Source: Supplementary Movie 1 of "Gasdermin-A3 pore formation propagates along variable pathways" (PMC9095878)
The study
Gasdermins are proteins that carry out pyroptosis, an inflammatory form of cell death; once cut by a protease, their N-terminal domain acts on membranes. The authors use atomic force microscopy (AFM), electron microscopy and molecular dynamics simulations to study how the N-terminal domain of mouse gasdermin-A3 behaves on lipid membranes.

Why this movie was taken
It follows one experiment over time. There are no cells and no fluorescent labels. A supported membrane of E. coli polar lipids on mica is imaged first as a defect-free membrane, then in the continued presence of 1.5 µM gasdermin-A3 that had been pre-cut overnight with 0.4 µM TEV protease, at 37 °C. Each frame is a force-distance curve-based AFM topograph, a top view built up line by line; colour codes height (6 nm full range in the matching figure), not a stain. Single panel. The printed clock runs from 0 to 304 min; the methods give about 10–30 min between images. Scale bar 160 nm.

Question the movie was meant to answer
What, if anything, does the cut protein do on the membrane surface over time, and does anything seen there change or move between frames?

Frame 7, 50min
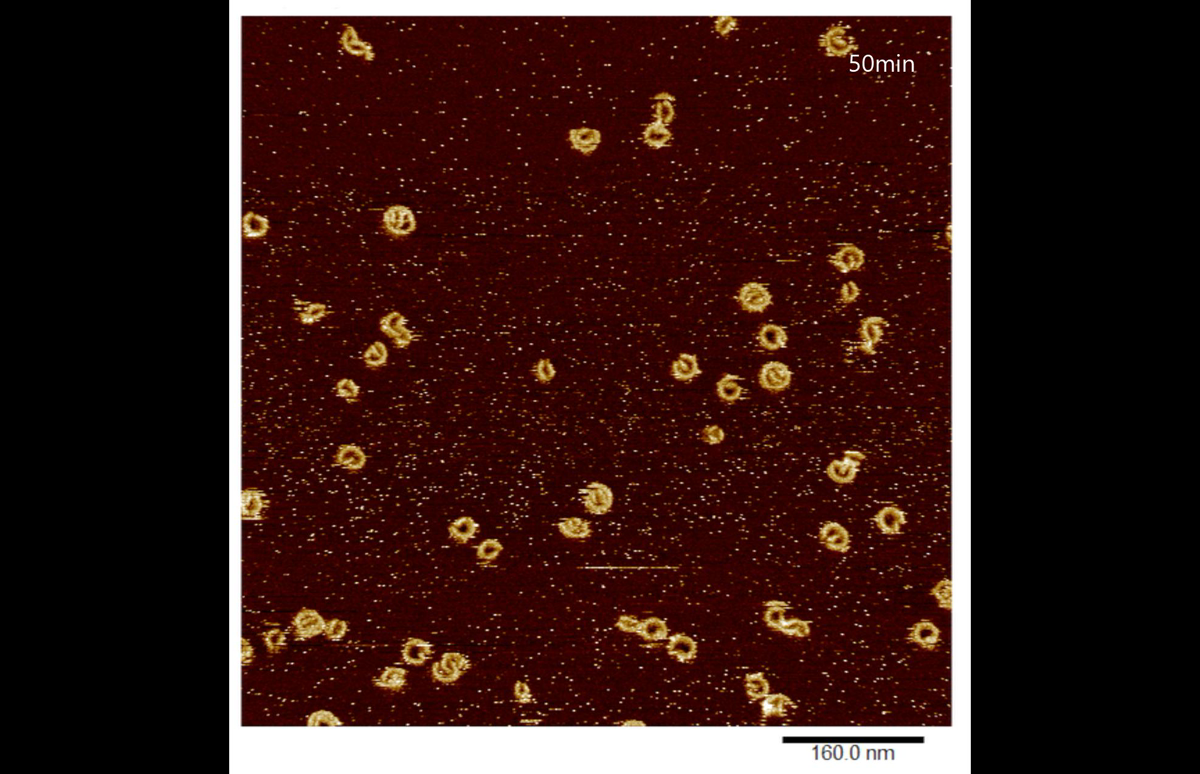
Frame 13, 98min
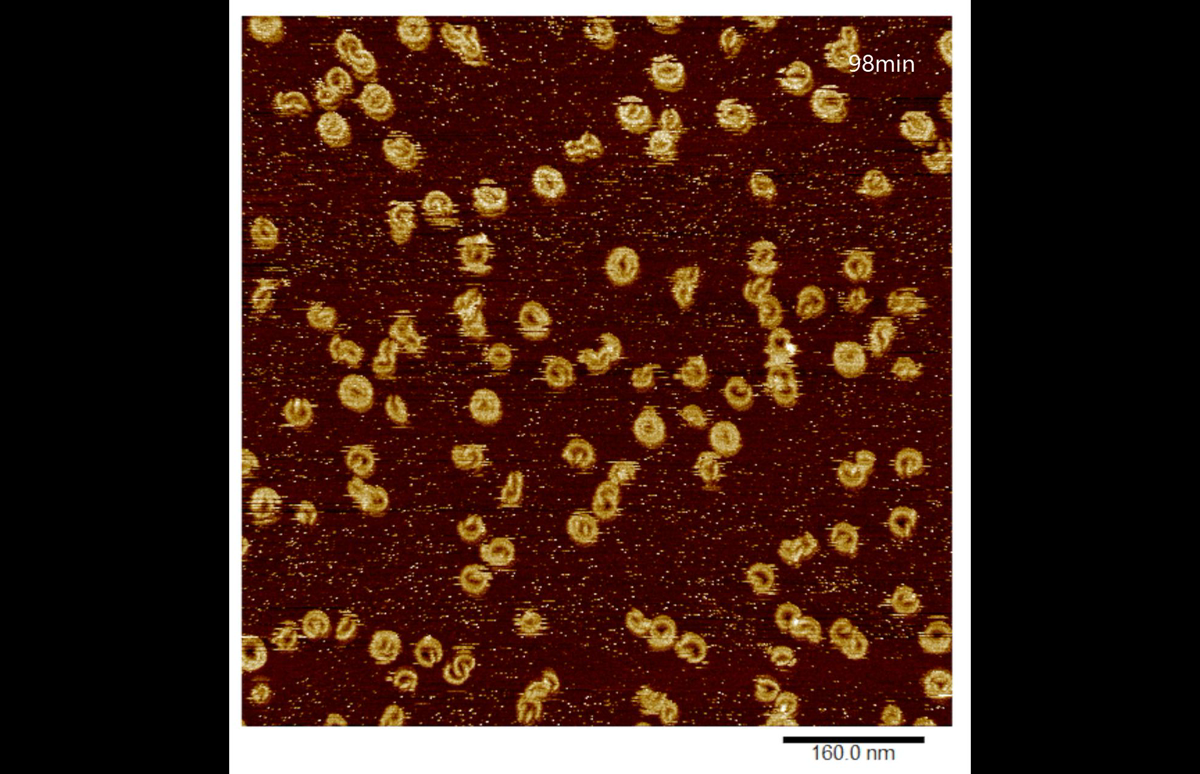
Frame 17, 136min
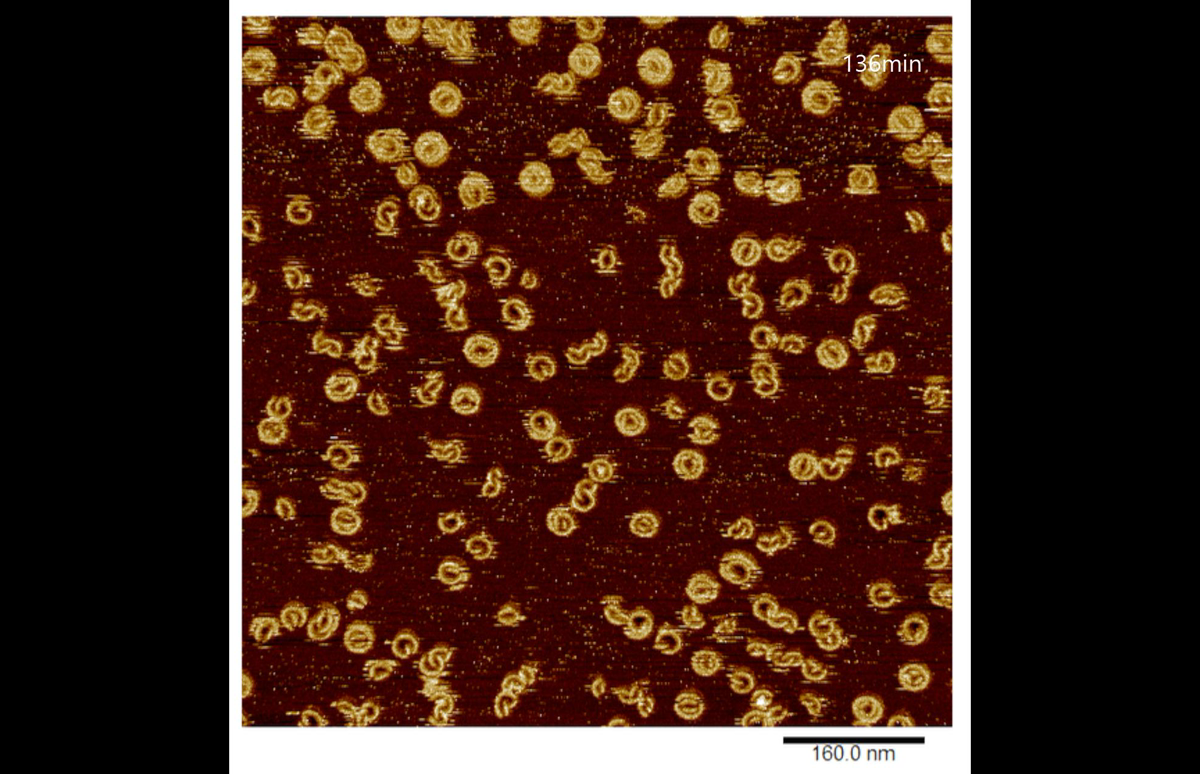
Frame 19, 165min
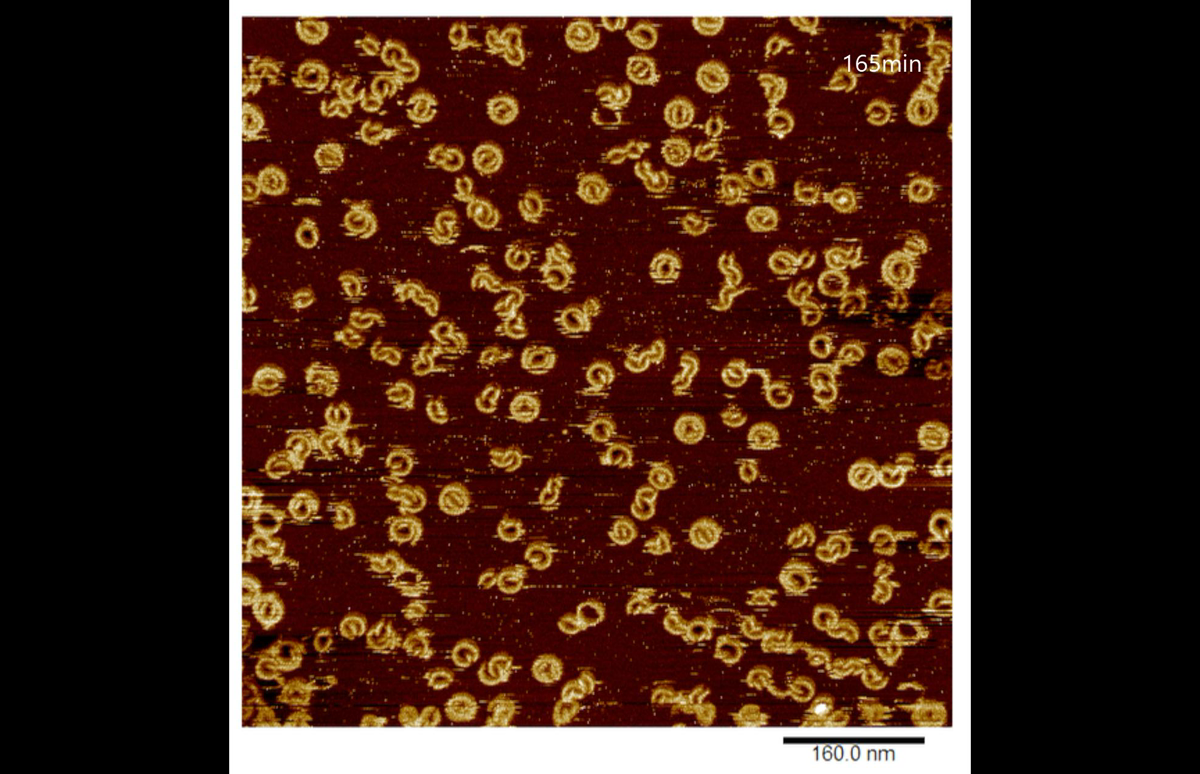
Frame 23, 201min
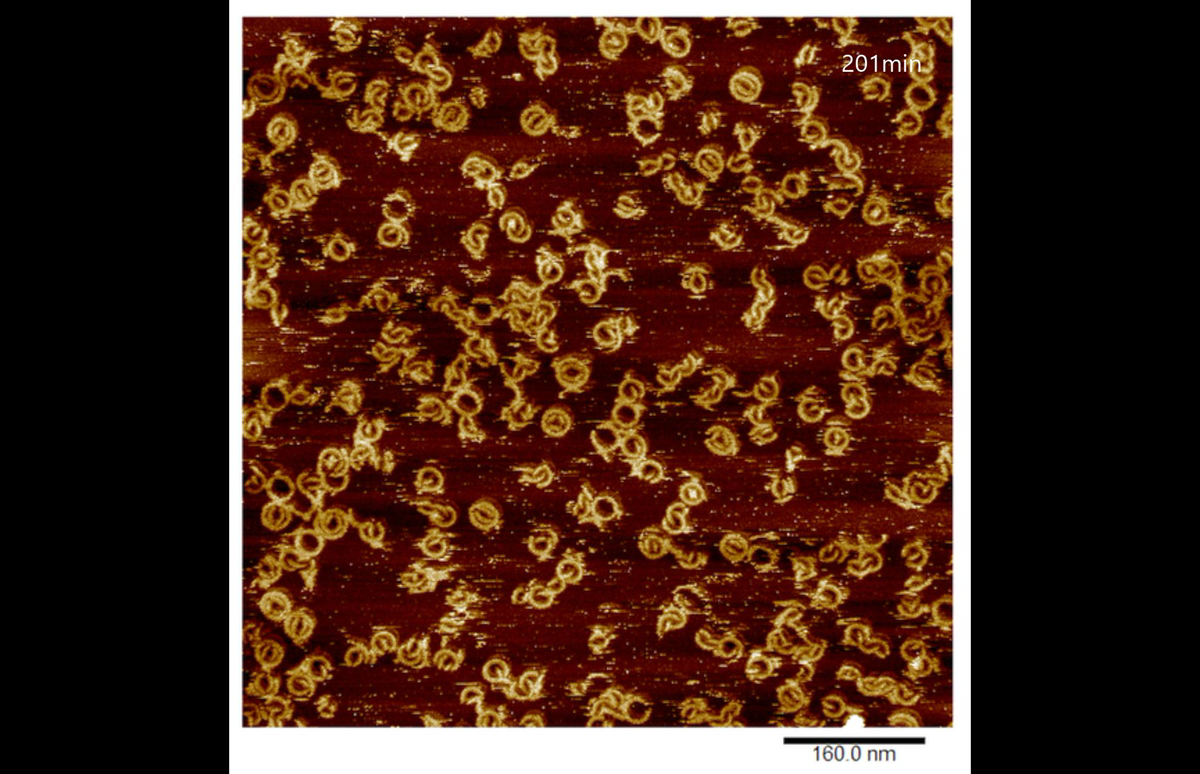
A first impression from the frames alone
Outer rings seem to be handed between neighbouring slits: one site loses its ring as the next gains one. Frames: in the left pair, the upper site carries a ring at 50 min and the lower is a small slit. By 60 min the upper is a bare hook and the lower has a ring enclosing protein. The upper site then becomes a lasting S-shape. In the right pair, the upper ring is ragged and the lower complete at 136 min. By 165 min the upper is complete and the lower is a bare slit. Inference: a loosely attached ring may hop between neighbouring fixed slits, or subunits freed by one rim may be captured by the next. This goes beyond independent gain and loss at each site. Caveat: both members of the right pair have rings at 75 and 114 min, so exchange is not strictly one-for-one, and two cases could be chance.

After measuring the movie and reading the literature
No sign that neighbouring slits exchange gasdermin rings
A few rings of cut gasdermin around small fixed slits really do vanish between scans (7 clear cases among 97 sites), but neither of the two proposed neighbour pairs shows a ring lost at one slit and gained at the other, and the whole field shows no significant exchange.

The tests went against the proposed handover. When cut gasdermin-A3 settles on a membrane, small slits stay fixed and many wear an outer ring. The first reader thought rings pass from one slit to the next. Matched loss and gain is present in 0 of the 2 pairs named. The decisive experiment, imaging a pair every few seconds, cannot be run here, and the other movies are simulations.

The movie holds 18 distinct scans, which I aligned. In the left pair the upper site does lose its ring between 50 and 60 min (coverage 1.0 to 0.58). Its partner covered 521 px before and 520 after, so it gained almost nothing. In the right pair the lower site loses its ring between 136 and 165 min, but the upper was ringed in all six scans from 60 to 165 min. Its ragged look is a cut across scan lines.

Across 97 sites, outer-radius changes in 35 close pairs were not opposed (r = +0.107; 6 opposite steps, 7.1 expected). A neighbour gained in 6 of 41 cases after a loss and 36 of 225 otherwise. Injected transfer of half of all losses was found in 80-90% of runs, but a tenth would usually be missed.

Some measurements lean the other way. A second score gave r = -0.096 (p = 0.11) and 4 opposite steps against 2.4. Losses were somewhat commoner beside neighbours (39/275 against 20/225, p = 0.07). One strict loss was matched by a neighbour's gain, about what chance allows. So minor exchange, or some other influence of neighbours, is not excluded.

What is seen is ring loss at fixed sites: 13 strict cases, 7 clear by eye, 2 edge artefacts and 4 ambiguous; 7 of the 13 sites had no close neighbour. Only one site clearly lost a ring and regained it with its slit intact. Two of the clear losses ended as hooks or S-shapes, which suggests reshaping in place.

The cause is untested. The paper reports mobile rings that appear, move and disappear (Fig. 2), a possible source. Yet rings enclosing slits survive in rinsed samples (Fig. 1e; Supplementary Fig. 4b), so the outer rings cannot all be that washable class. Supplementary Fig. 3 prints this series without remarking on enclosure, and Fig. 8's model has no exchange. The nearest other paper opened, on human gasdermin-D, describes inner remnants leaving a lasting ring. Little new remains: occasional loss of an outer ring from a fixed slit.

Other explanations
1. Direct handover as the main route: about 5%. For: one strict match of 6 combinations, close to the 0.6 expected by chance; lean of the coverage score, p=0.11. Against: 0 of 2 named pairs; radius test null with 80-90% power for transfer of half of losses. Minority transfer not excluded.
2. Reshaping in place (ring plus slit rearranging into a hook or S): about 18% as the main cause. For: sites 79 (pair A upper) and 35, 2 of the 7 clear losses, end as hook or S shapes; growth of arcs and clusters is in the paper's model. Against: site 38 is ringed, bare, then ringed again, and pair B lower weakens and recovers.
3. Imaging artefact (blunter tip at 98-114 min, scan cuts, edges, tip displacing weak rings): about 7% as the whole account. It explains 2 of 13 strict losses outright, perhaps 4 more, and pair B's ragged ring. Against as whole account: ring loss in pair B at 165 min with its neighbour intact in the same scan. The review file shows rinsed inserted oligomers are not pushed by the tip; this was not tested for the rings here.

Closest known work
PMC9095878 (source; opened) is nearest: same data; mobile rings appear, move and disappear. Left over: loss of an outer ring from a fixed slit, clear at 7 of 97 sites, is printed in Supplementary Fig. 3 but not discussed in what I read.
PMC6043855 (human gasdermin-D AFM, EMBO J 2018; passages opened): arcs and slits fuse into stable rings; inner remnants can vanish with the ring unchanged. Differs: here the outer ring goes.
PMC9479151, PMC11802827 (not opened; abstract openings): simulations on insertion against assembly of gasdermin-A3.
PMC9884259, PMC4841516 (not opened; abstract openings): high-speed AFM of streptolysin O and listeriolysin O; no ring exchange mentioned there.

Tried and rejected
Global drift correction plus quadratic warp. 127 clustered sites merged to 97. Connected-component boxes rejected as the main score because neighbours fuse at 98, 114 and 180 min. Automated centres missed pair A by about 10 px, so the four named sites were scored with a free-centre annulus, later applied to all 97 sites with angles facing neighbours excluded. Radius histograms are not cleanly bimodal. Dropped after checking: the broad claim that slits are reversible docking posts (1 clear of 97), the claim of full independence between neighbours, and firm assignment of outer rings to the mobile class (rinsed samples keep some). Not done: blind manual scoring of all sites, power test for the coverage score, seconds-scale imaging.

